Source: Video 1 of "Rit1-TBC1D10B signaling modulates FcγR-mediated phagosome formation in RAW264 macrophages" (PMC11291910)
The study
The authors use RAW264 cells, a mouse macrophage line, to ask whether the small Ras-family GTPase Rit1 and the TBC1D10 family of GTPase-activating proteins play any part in phagocytosis through Fcγ receptors. The particles offered to the cells are sheep erythrocytes coated with rabbit IgG (IgG-Es).

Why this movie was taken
It is part of the basic description of where Rit1 is in living macrophages. The cells were transfected with wild-type Rit1 tagged with GFP, and IgG-Es were added. Left panel, labelled "Phase": phase contrast, showing cells and erythrocytes. Right panel, labelled "Rit1": GFP-Rit1 fluorescence by laser confocal microscopy, in greyscale (brighter means more GFP-Rit1). The erythrocytes carry no fluorescent label. Images were taken every 15 s and are played at 90 times real time; no clock is printed. Some file frames are repeats. The scale bar has no printed value; the related figure gives 10 µm.

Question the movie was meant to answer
Where is GFP-Rit1 in the macrophage before, during and after its encounter with an IgG-coated erythrocyte, and does its distribution change over time?

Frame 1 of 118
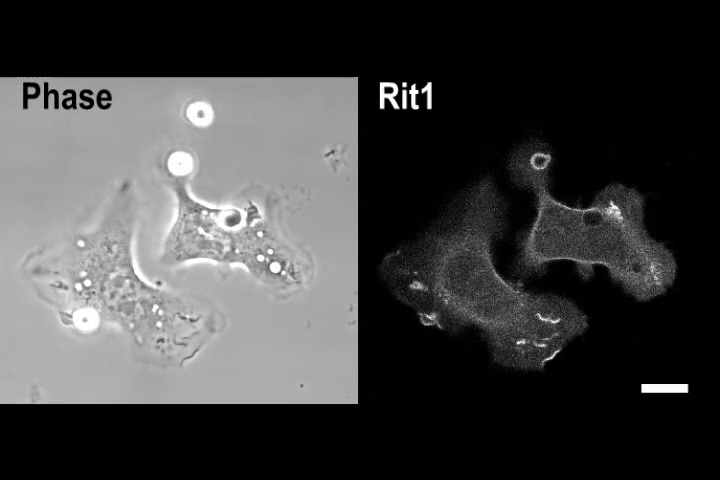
Two RAW264 macrophages are meeting sheep erythrocytes coated with IgG. In Fcγ-receptor phagocytosis generally, clustered receptors signal through Src-family kinases and Syk to actin and PI3-kinase. The plasma membrane then advances around the particle as a cup, seals, and becomes a phagosome that matures by fusing with endosomes and lysosomes. Rit1 is a Ras-family GTPase that lacks a lipid anchor and is known to hold to membranes through its basic C-terminal tail. The GFP tag reports where Rit1 is, not whether it is GTP-bound.

Uptake seems to be under way already. The upper macrophage reaches one erythrocyte through a narrow extension, and GFP-Rit1 rings that unlabelled particle, so macrophage membrane probably surrounds it as a cup; one plane cannot show whether it has closed. The free erythrocyte beyond has no signal. The lower macrophage holds another erythrocyte at its margin, beside Rit1-bright folds.

Elsewhere Rit1 outlines the plasma membrane and is strongest in ruffles, matching the dark folds in phase, although folded membrane alone would add brightness. A round body inside the upper cell, perhaps an erythrocyte taken up earlier, excludes GFP and lacks a bright rim. If so, Rit1 may leave phagosomes with time, which the movie can test.

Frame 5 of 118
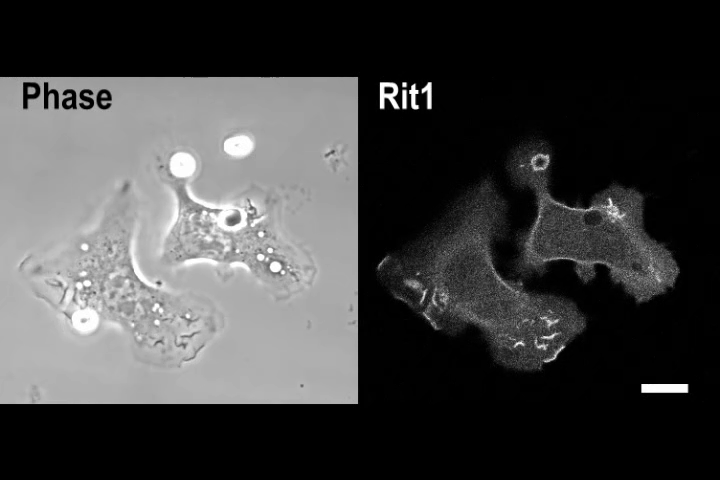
Both macrophages are rebuilding their ruffles faster than they are changing their grip on the erythrocytes, and GFP-Rit1 follows the moving membrane. The interval covers a single 15 s step, since the intervening frames are repeats. In that step the lower cell replaces the fold beside its erythrocyte with a Rit1-bright edge along the neighbouring margin and curved folds just inside it, matched by new folds in phase. Its opposite lobe and the upper cell also rearrange their bright ridges. Such speed fits actin-driven ruffling, probably carrying Rit1 with the plasma membrane; selective recruitment cannot be separated from stacked membrane here.

The upper cell keeps its Rit1 ring around the erythrocyte on the extension, so this association outlasts a ruffle's reshaping, though closure remains unresolved. The presumed older phagosome still has no bright rim. The free erythrocyte shifts about 11 µm, roughly two of its own diameters, and tilts without visible contact, probably carried by the medium.

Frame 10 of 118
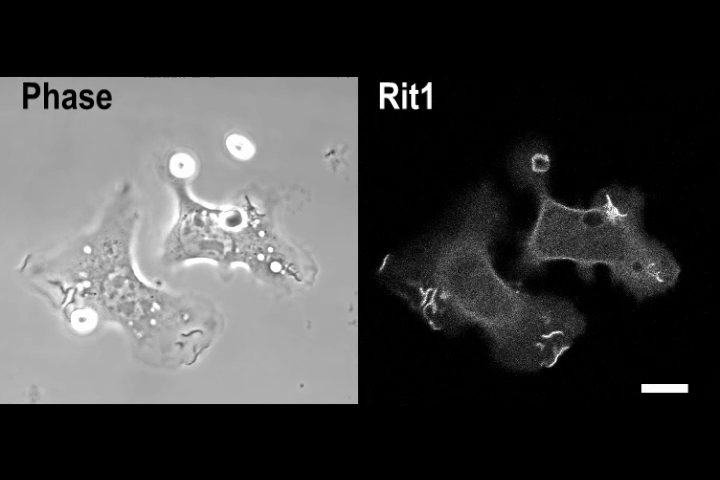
Both macrophages keep remodelling their ruffles within what is probably one 15 s step, while GFP-Rit1 stays around the erythrocyte held on the upper cell's extension. The ring is slightly squarer but no wider, so there is no sign that the particle has been drawn in or that Rit1 has left it.

In the lower cell's far lobe, many short folds give way to a few longer, curved Rit1-bright ridges, matched by dark folds in phase. They may have merged or flattened, though the dimmer lamellae suggest a small focus shift that could hide some. Folds also crowd beside this cell's erythrocyte, but Rit1 makes no ring there, so a cup is not evident in this plane.

The upper cell raises a brighter, spiked ruffle beside the presumed older phagosome, which still lacks a Rit1 rim, and forms another at its far end. Rit1 thus continues to track folded surface membrane, probably shaped by actin, rather than this internal compartment.

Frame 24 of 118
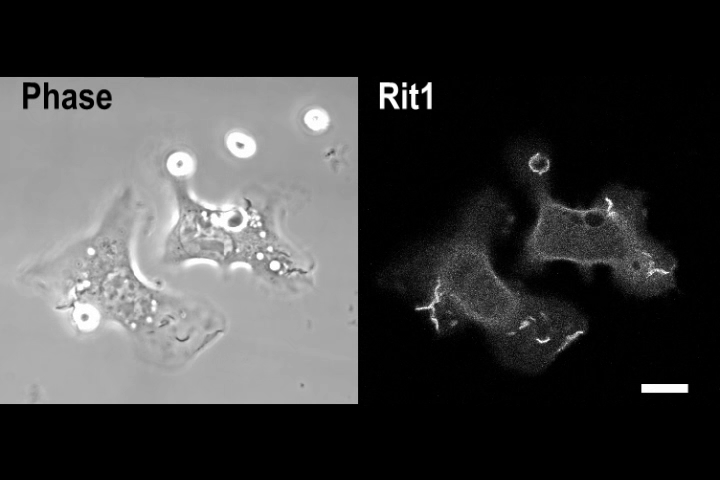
Over about 45 s, both macrophages take down some ruffles and build others, while the upper cell keeps its GFP-Rit1 ring on the erythrocyte at the end of its extension. That ring becomes rounder and slightly wider, closer to the particle's outline. Membrane may have advanced to a broader part of the particle, but a small focus change would look the same. The erythrocyte has not been drawn toward the cell body.

The lower cell loses its outermost ruffle within two steps, in GFP-Rit1 and in phase, so Rit1 leaves no bright patch behind when a fold flattens. Beside its erythrocyte, clustered folds resolve into a branched ridge reaching along one side of the particle. This could be an early, partial cup or simply a neighbouring ruffle. Its far lobe builds a longer, straighter Rit1-bright edge with short folds behind it.

The presumed older phagosome still lacks a bright rim. A new erythrocyte drifts in without contact.

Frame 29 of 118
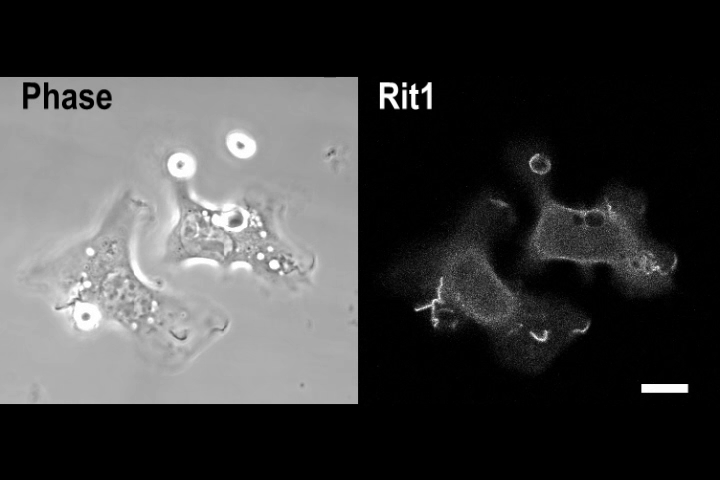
The macrophages keep turning over ruffles in what is probably one 15 s step, and GFP-Rit1 appears and fades with the folds. The upper cell almost loses the spiked ruffle beside its presumed older phagosome, while at its far end a linear fold gives way to a curved Rit1-bright margin with small loops just inside. In the lower cell's far lobe, the long straight edge shortens to a hook and another fold deepens into a U. Curling ruffles can close into macropinosomes in macrophages, but closure is not seen here. This cell also raises a new fold at its tip facing the upper cell, visible in both channels.

The Rit1 ring around the erythrocyte on the extension persists and looks smoother, with no inward movement. The lower cell's branched ridge still does not encircle its erythrocyte. The presumed older phagosome now has a faint outline and a smaller GFP-excluding vacuole beside it; a slight focus shift could reveal both, so Rit1 recruitment is not established.

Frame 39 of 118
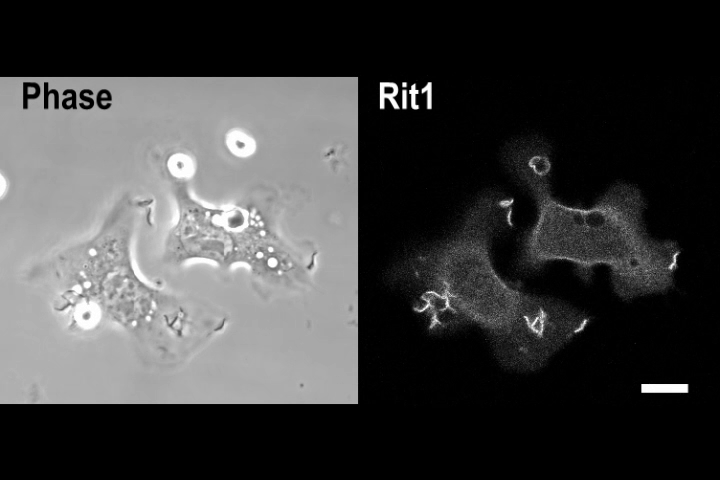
The macrophages keep building and dismantling ruffles over two 15 s steps, and GFP-Rit1 goes wherever membrane folds. At the lower cell's tip facing its neighbour, one faint fold brightens and a second rises along the adjacent edge; both darken in phase, so Rit1 is marking real new ruffles. In its far lobe, the U-shaped fold deepens and then becomes a branched, nearly triangular figure. Its arms may be meeting around a space that is bright in phase, but no separated macropinosome can be told apart from the folds yet.

Beside the lower cell's erythrocyte, the branched ridge breaks into a looped network. Its Rit1-bright arms now lie along about half of the particle's edge, up from about a quarter, so an early cup is as likely as plain ruffling.

The upper cell loses its small loops, keeping a compact marginal ruffle. The GFP-excluding spot near that end matches a vesicle already present in phase, so it is no evidence of fresh uptake. Its erythrocyte ring persists, unevenly bright, with no inward movement, and the presumed older phagosome still lacks a strong Rit1 rim.

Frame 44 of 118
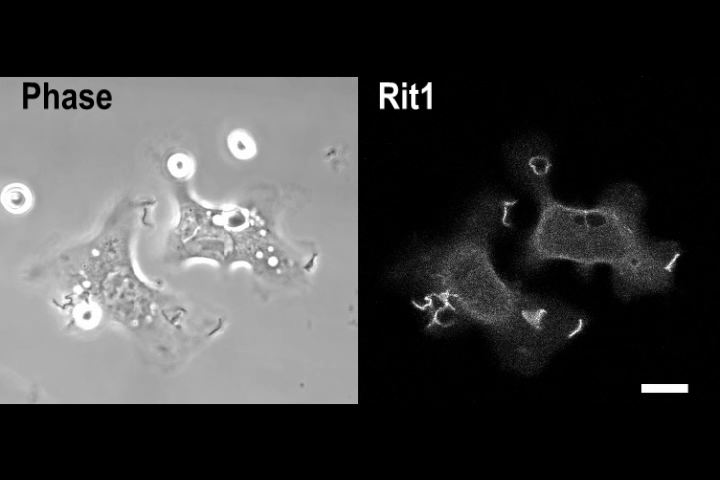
The lower macrophage now appears to be extending membrane around its erythrocyte, in one 15 s step. Part of the looped network has become a curved GFP-Rit1 line that follows a little over half of the erythrocyte's edge, while branched folds persist outside it. This arc makes an early cup more likely than ruffling alone, perhaps built from nearby ruffles as Fcγ receptors engage IgG. It is still incomplete in this plane, and Rit1 may be there simply as a plasma-membrane resident.

In the far lobe, the triangular outline fills with Rit1 signal while phase shows dark folds around a bright spot about 1.6 µm across. A ruffle has probably tilted or flattened into the optical section, perhaps over fluid that is being enclosed; a halo beside the folds could look similar, so a macropinosome is possible but not established.

The upper cell keeps an uneven Rit1 ring around its erythrocyte, without drawing it in. Its two adjacent internal vacuoles exclude GFP more clearly, but only a faint line divides them, so strong Rit1 recruitment remains absent. Another erythrocyte drifts in, untouched.

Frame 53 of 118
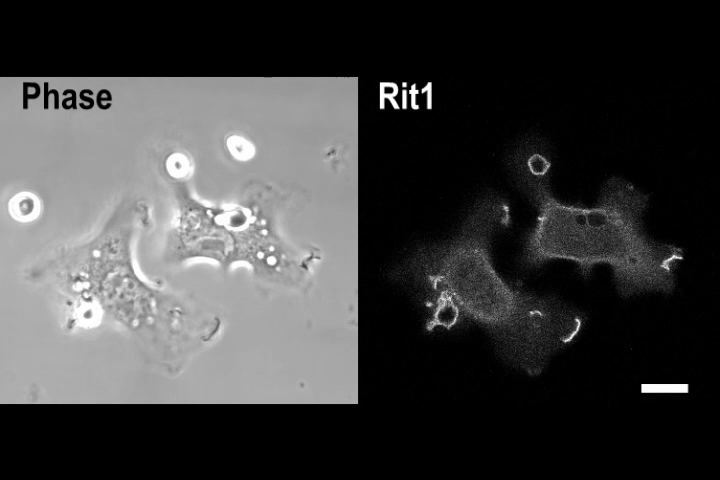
The lower macrophage now surrounds its erythrocyte with Rit1-bearing membrane, at least in this plane. Over two 15 s steps, the partial arc first extends around most of the open side, then closes into a ring that is thicker and brighter, while the outer branched folds shrink to fragments. This confirms the cup suggested in my last note. Adjacent ruffle membrane may have been drawn into it, or simply collapsed as the cup advanced, probably driven by actin downstream of Fcγ receptors. The erythrocyte stays phase-bright at the margin, so sealing and internalisation are unproven. The stronger signal could mean Rit1 enrichment or merely closely apposed or folded membrane.

In the far lobe, the filled triangle shrinks to a line, then a small arc, and a round phase-bright body about 1.5 µm across stays behind among the withdrawing folds. The ruffle has therefore probably closed into a macropinosome. GFP-Rit1 around it is barely above its surroundings, so Rit1 has either left the new vesicle or its wall lies outside the optical section.

The upper cell's Rit1 ring becomes more even, with its erythrocyte still on the extension; the internal vacuoles still lack a strong rim.

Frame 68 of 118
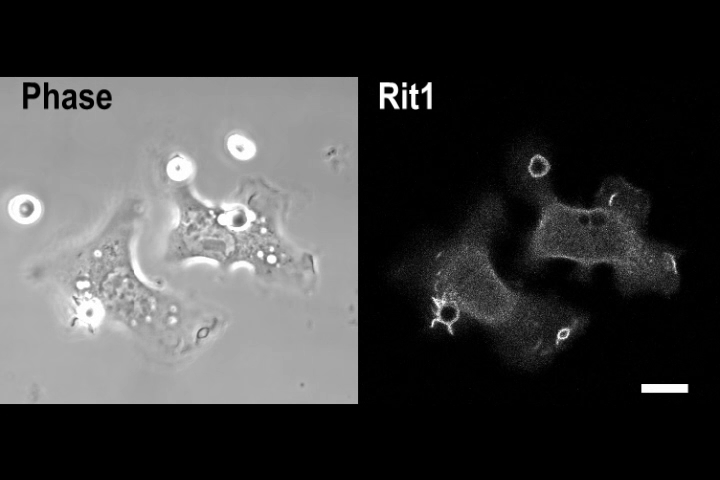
The lower macrophage curls a ruffle in its far lobe into what looks like a macropinocytic cup, over about 45 s. The Rit1-bright marginal fold first thickens and gains an inner fold, then forms a loop with a trailing tail, and finally becomes a compact oval about 2 µm across with a dark lumen. Phase shows a matching dark-walled oval rather than a clear bright vesicle, so its top may still be open; sealing is not shown. Rit1 stays on its wall. Deeper in the same lobe, the macropinosome left by the earlier triangle stands clear of folds as a round phase-bright vesicle, about 1.7 µm across, with Rit1 around it close to the level of its surroundings. Rit1 therefore appears strong on the open cup and weak on the vesicle already formed.

The same cell keeps its Rit1 ring around the erythrocyte while folds near the cup thin into spurs radiating from it, also dark in phase. Surface folds thus still join the cup, and the particle is not visibly drawn in. The ruffle facing the neighbour vanishes within one step.

The upper cell flattens its branched end ruffle to a thin edge and raises another on its upper lobe. Its erythrocyte ring persists, and its internal vacuoles still lack a strong Rit1 rim.

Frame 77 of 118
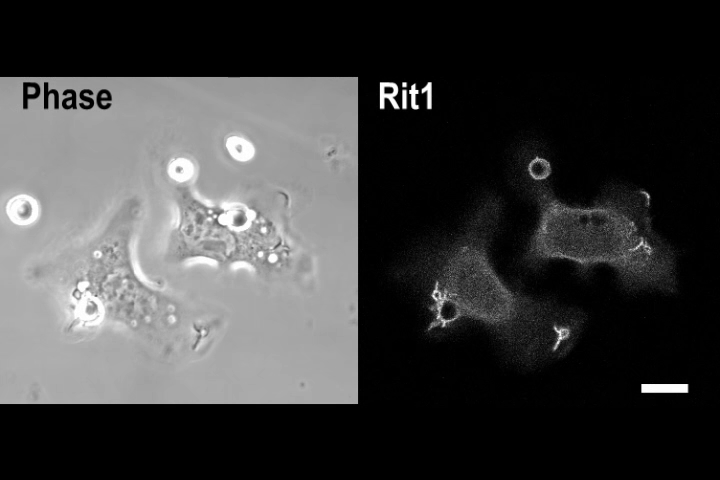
The lower macrophage's macropinocytic cup has probably closed, over two 15 s steps. Its Rit1-bright oval narrows while its tail lengthens, then a second arm appears, leaving a small loop on a Y-shaped fold. In phase the lumen of that loop brightens step by step into a compact bright spot about 1 µm across, as a small fluid vesicle would look; a narrowing cup seen end-on remains possible. Rit1 still marks the wall of this loop strongly.

Around this cell's erythrocyte, Rit1-bright folds gather into loops on the outer side, while in the last step the rim facing the cell body dims by nearly a fifth. In that same step the erythrocyte loses its solid phase brightness and a darker area opens on the side toward the cell body. Deeper enclosure with early Rit1 loss could explain both, but free erythrocytes change appearance too, so a focus shift may contribute.

The upper cell loses its two earlier ruffles within one step, then builds a branched one beside the cell body and a curved one on its upper lobe. Rit1 still rings its erythrocyte but not its internal vacuoles.

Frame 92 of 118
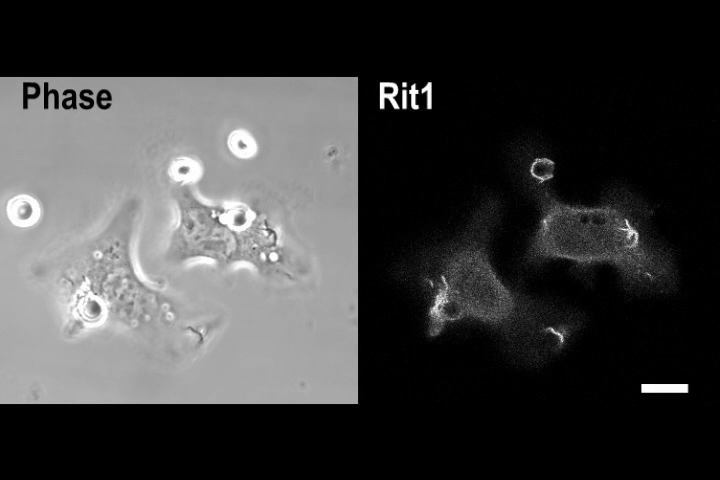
The lower macrophage has probably enclosed its erythrocyte, and the membrane facing the cell body has lost its GFP-Rit1. Within the first 15 s of this 45 s interval that inner rim falls to about the cytoplasmic level, and it does not recover. The outer loops merge into a bright, ragged band that continues along the cell margin past the particle, so the band is probably surface membrane and ruffles pressed against the compartment, rather than a Rit1-rich half of its wall. Phase shows a much darker particle, now like the upper cell's presumed phagosome. In other phagocytes PI(4,5)P2 and PI(3,4,5)P3 promptly disappear from sealed phagosomes (PMC10399989), which could release Rit1's basic tail. The GFP-excluding hole also shrinks and fills with faint signal, so some focal change contributes, and sealing itself remains unseen.

In the far lobe, the Rit1-bright folds open into an S and shorten to an arc, but the small phase-bright vesicle stays in place beside them, just under 1 µm across, as Rit1 around it fades. The folds collapse; the vesicle does not.

The upper cell loses its upper-lobe ruffle and gathers branched folds beside the cell body into a compact hook. Its erythrocyte ring opens into a C: the side away from the neighbouring macrophage dims by about a third while the rest keeps its brightness, and the particle lengthens and bulges through that gap. The cup's mouth therefore probably lies there, still open.

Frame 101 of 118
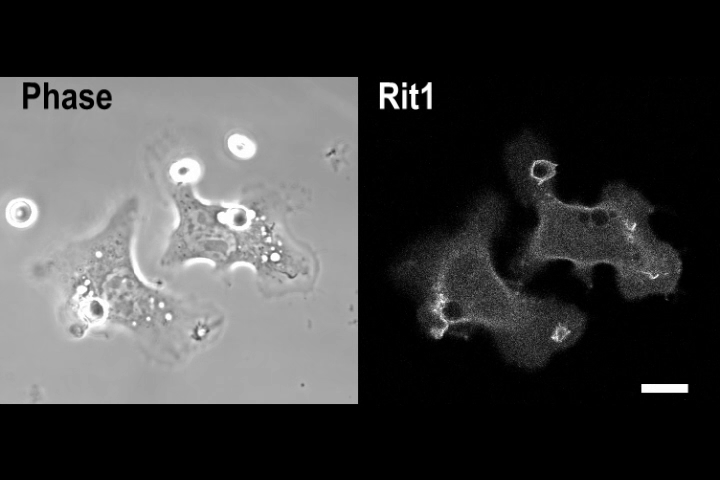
The lower macrophage now seems to hold its erythrocyte in a compartment with no GFP-Rit1 rim on the side facing the cell body. Over two 15 s steps the GFP-excluding hole becomes round and sharp, yet its inner border is no brighter than the cytoplasm, while bright folds and a small loop persist on the outer side, along the cell margin. The focus has probably moved toward the substrate, sharpening the thin lamellae, so their brightening is not spreading. The hole's fading in my last note was therefore probably partly focus, but the missing inner rim now looks real. It resembles the upper cell's vacuoles, also still without a strong Rit1 rim. Sealing remains unproven.

In the far lobe, the arc crumples into a clump, then opens into a Rit1-bright loop around a dark lumen. In phase the lumen is the small bright vesicle already there, now about 1.5 µm across inside a dark rosette. The macropinosome may have swollen or fused, though the focal shift could exaggerate its growth, and ruffles still crowd around it.

The upper cell shrinks its hook and raises a V-shaped fold at its far end. Its erythrocyte ring brightens again across the gap and draws out to a point there, so membrane is probably advancing over the bulging part of the particle.

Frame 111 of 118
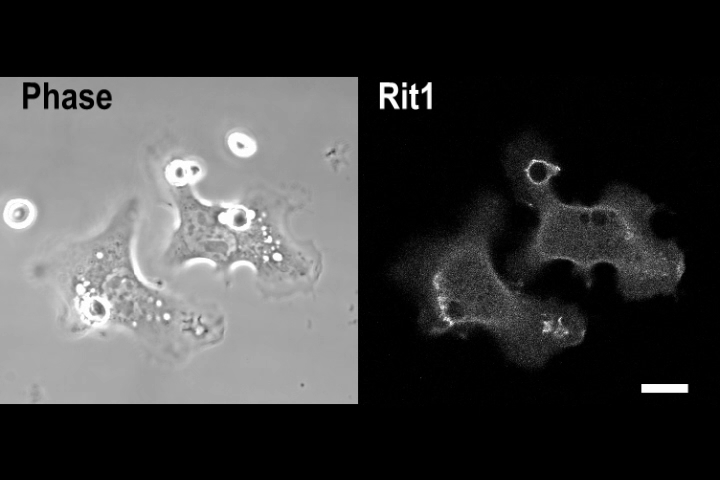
The upper macrophage appears to be squeezing the erythrocyte on its extension, over two 15 s steps. In phase the single bright oval becomes two unequal lobes. The GFP-Rit1 ring turns rounder and widens from about 4.4 to 5.3 µm around the larger lobe, and Rit1-bearing membrane now crosses between the lobes, while a Rit1-bright point lengthens beside the smaller one, where the ring had gaped. Tilting alone now fits less well. Macrophages are known to constrict antibody-coated targets, sometimes into dumbbell shapes (PMC8585483), but a bleb or an overlapping small body could look similar. The particle stays on the extension.

The lower cell flattens the outer loop beside its erythrocyte, lost in both channels, and gathers folds along the adjoining margin. The GFP-excluding hole remains without a rim on its inner side, so local Rit1 loss persists.

In the far lobe, the ruffles around the macropinosome spread into a star, then into two fold clusters, while the phase-bright vesicle stays among them at about 1.5 µm. Rit1 near it is patchy and cannot be separated from the overlying folds. The upper cell's V-shaped fold disperses and its end margin brightens.

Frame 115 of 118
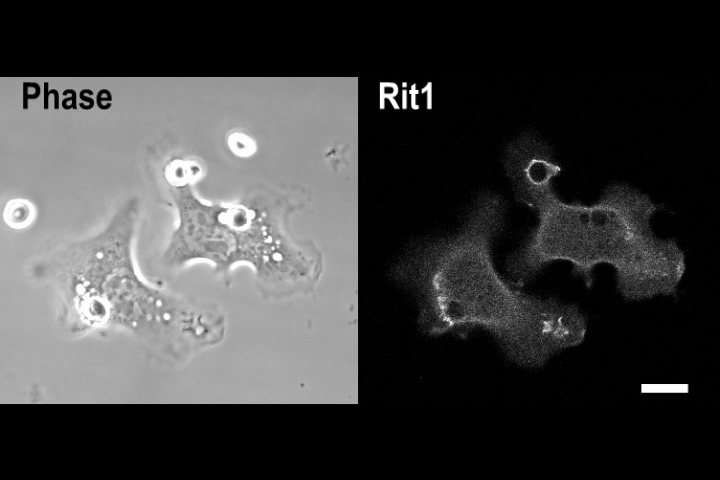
The macrophages show no new behaviour here: every ruffle, both erythrocyte contacts and even the drifting free erythrocytes are unchanged, so these are repeats of one recorded image. The stillness is therefore not evidence that ruffling or uptake has stopped, nor that the pinched erythrocyte or the patchy cup is stable.

The last recorded state still bears on the question. GFP-Rit1 marks the plasma membrane and its folds, rings the larger lobe of the upper cell's erythrocyte with a pointed extension beside the smaller lobe, and is bright only on the outer side of the lower cell's erythrocyte, where the cell margin runs. The upper cell's internal vacuoles lack a strong rim. This fits Rit1 being present on cup membrane and reduced on more enclosed compartments. The lower cell's particle did lose its inner rim while under view, but neither erythrocyte was seen to seal, and the presumed older phagosome was already there at the start, so loss after closure is inferred rather than followed.

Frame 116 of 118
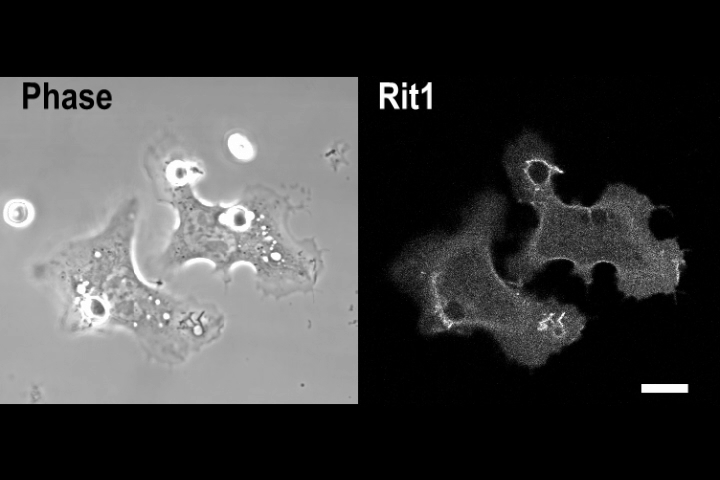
The lower macrophage keeps the macropinosome in its far lobe while reshaping the ruffles above it, within one 15 s step. The fold clusters resolve into two zigzag Rit1-bright ridges, and beside one the phase-bright vesicle, now about 1.7 µm across, matches a round, GFP-excluding lumen with a thin Rit1 rim. The vesicle was already there among the folds; what is new is that its wall is visible, probably because the folds moved aside and focus moved toward the thin lamellae. The rim is dimmer than the ridges, as expected for a single membrane beside folded ones, and whether the vesicle is fully cut off cannot be told.

On the upper cell's extension, the erythrocyte's smaller lobe dims and a dark streak matches a longer Rit1 spur, while the ring widens slightly to about 5.6 µm and looks unbroken. The cup may have closed at the neck, drawing in the small lobe or leaving it outside, or that lobe was a bleb that collapsed. GFP-bearing cytoplasm now surrounds much of the ring, so the particle sits within a broadened extension, although the lower focal plane helps reveal it. The lower cell's erythrocyte still lacks an inner rim, and the upper cell's vacuoles show only a line between them.

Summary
RAW264 macrophages capture IgG-coated erythrocytes with plasma membrane that is generally driven around the particle by actin, downstream of Fcγ receptors. GFP-Rit1 behaves as a resident of that membrane. The movie spans 6 min in 25 images 15 s apart. Ruffles form and vanish within single steps, and Rit1 follows them, leaving no lasting patches. The upper cell already has a Rit1 ring around an erythrocyte on its extension at the start. The ring widens from about 3 to 4 µm in the first 90 s, gapes on one side at about 4 min 45 s as the particle bulges out, then closes around a two-lobed particle and reaches about 5.5 µm by 6 min. The particle moves only about 2 µm toward the cell body and stays on the extension. The lower cell begins with folds beside its erythrocyte, makes an arc at about 2 min 15 s, and completes a ring in this plane by 2 min 45 s. Between 3 min 45 s and 4 min 15 s the inner rim falls to cytoplasmic level and the particle darkens in phase, like the upper cell's presumed phagosome. By 6 min it lies roughly 2 µm further in than at the start, so uptake is probable. Ruffles in this cell's far lobe leave two probable macropinosomes, visible in phase from about 2 min 45 s and 4 min.

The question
The movie answers this partly. Before engagement, GFP-Rit1 outlines the plasma membrane, concentrates in ruffles and gives a diffuse cell-body signal (frames 1 and 29). During engagement it lines the cup: frames 44–53 show a ring forming in the lower cell, and the upper cell's particle carries Rit1 throughout, weaker at the open mouth in frames 87–96. Afterwards it appears reduced: from frame 82 there is no rim above cytoplasm on the inner side of the lower cell's erythrocyte, and the presumed older phagosome never gains one. In another movie of this study, engulfed erythrocytes likewise lack a Rit1 rim while cups have one, though that cell also carries extra TBC1D10B. Distribution therefore changes with the membrane. Sealing was not seen, focus shifts, and there is no membrane reference, so neither Rit1 enrichment nor loss after closure is proven.

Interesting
1. The lower cell's compartment loses Rit1 within about 30 s, together with the particle's darkening (frames 72–82). The bright signal left on the outer side runs on along the cell margin, so it is probably surface membrane against the compartment. PI(4,5)P2 and PI(3,4,5)P3 promptly disappear from sealed phagosomes (PMC10399989), and Rit1's tail binds phosphoinositides (PMC13565119), so closure could release it. I am fairly sure of the loss but unsure of the cause. Z-stacks with a general membrane marker, PI(4,5)P2 and surface-charge probes, and a Rit1 tail mutant would test it.

2. The two cups progress differently. The upper cup keeps Rit1 for 6 min and seems to squeeze its particle at the mouth late on, while the lower one forms and loses its inner rim within about 2 min. Closure may be slow on a thin extension. The difference is clear, but two cells explain little, and the small lobe could be a bleb. Adding a membrane-impermeant anti-IgG label would show whether each is sealed, and many more cups should be timed.

3. Rit1-bright ruffles leave two phase-bright vesicles. The first shows almost no Rit1 rim once its folds withdraw (frames 53–72), while the second still has one at frame 116, beside active folds. In RAW264 cells, PI(4,5)P2 is lost from macropinosomes early in their maturation (PMC2726762), so Rit1 may leave these as it leaves phagosomes. I am fairly sure of the vesicles, less of their sealing. Fluid-phase dextran with GFP-Rit1 would show when Rit1 leaves, and Rit1 knockdown whether it matters.

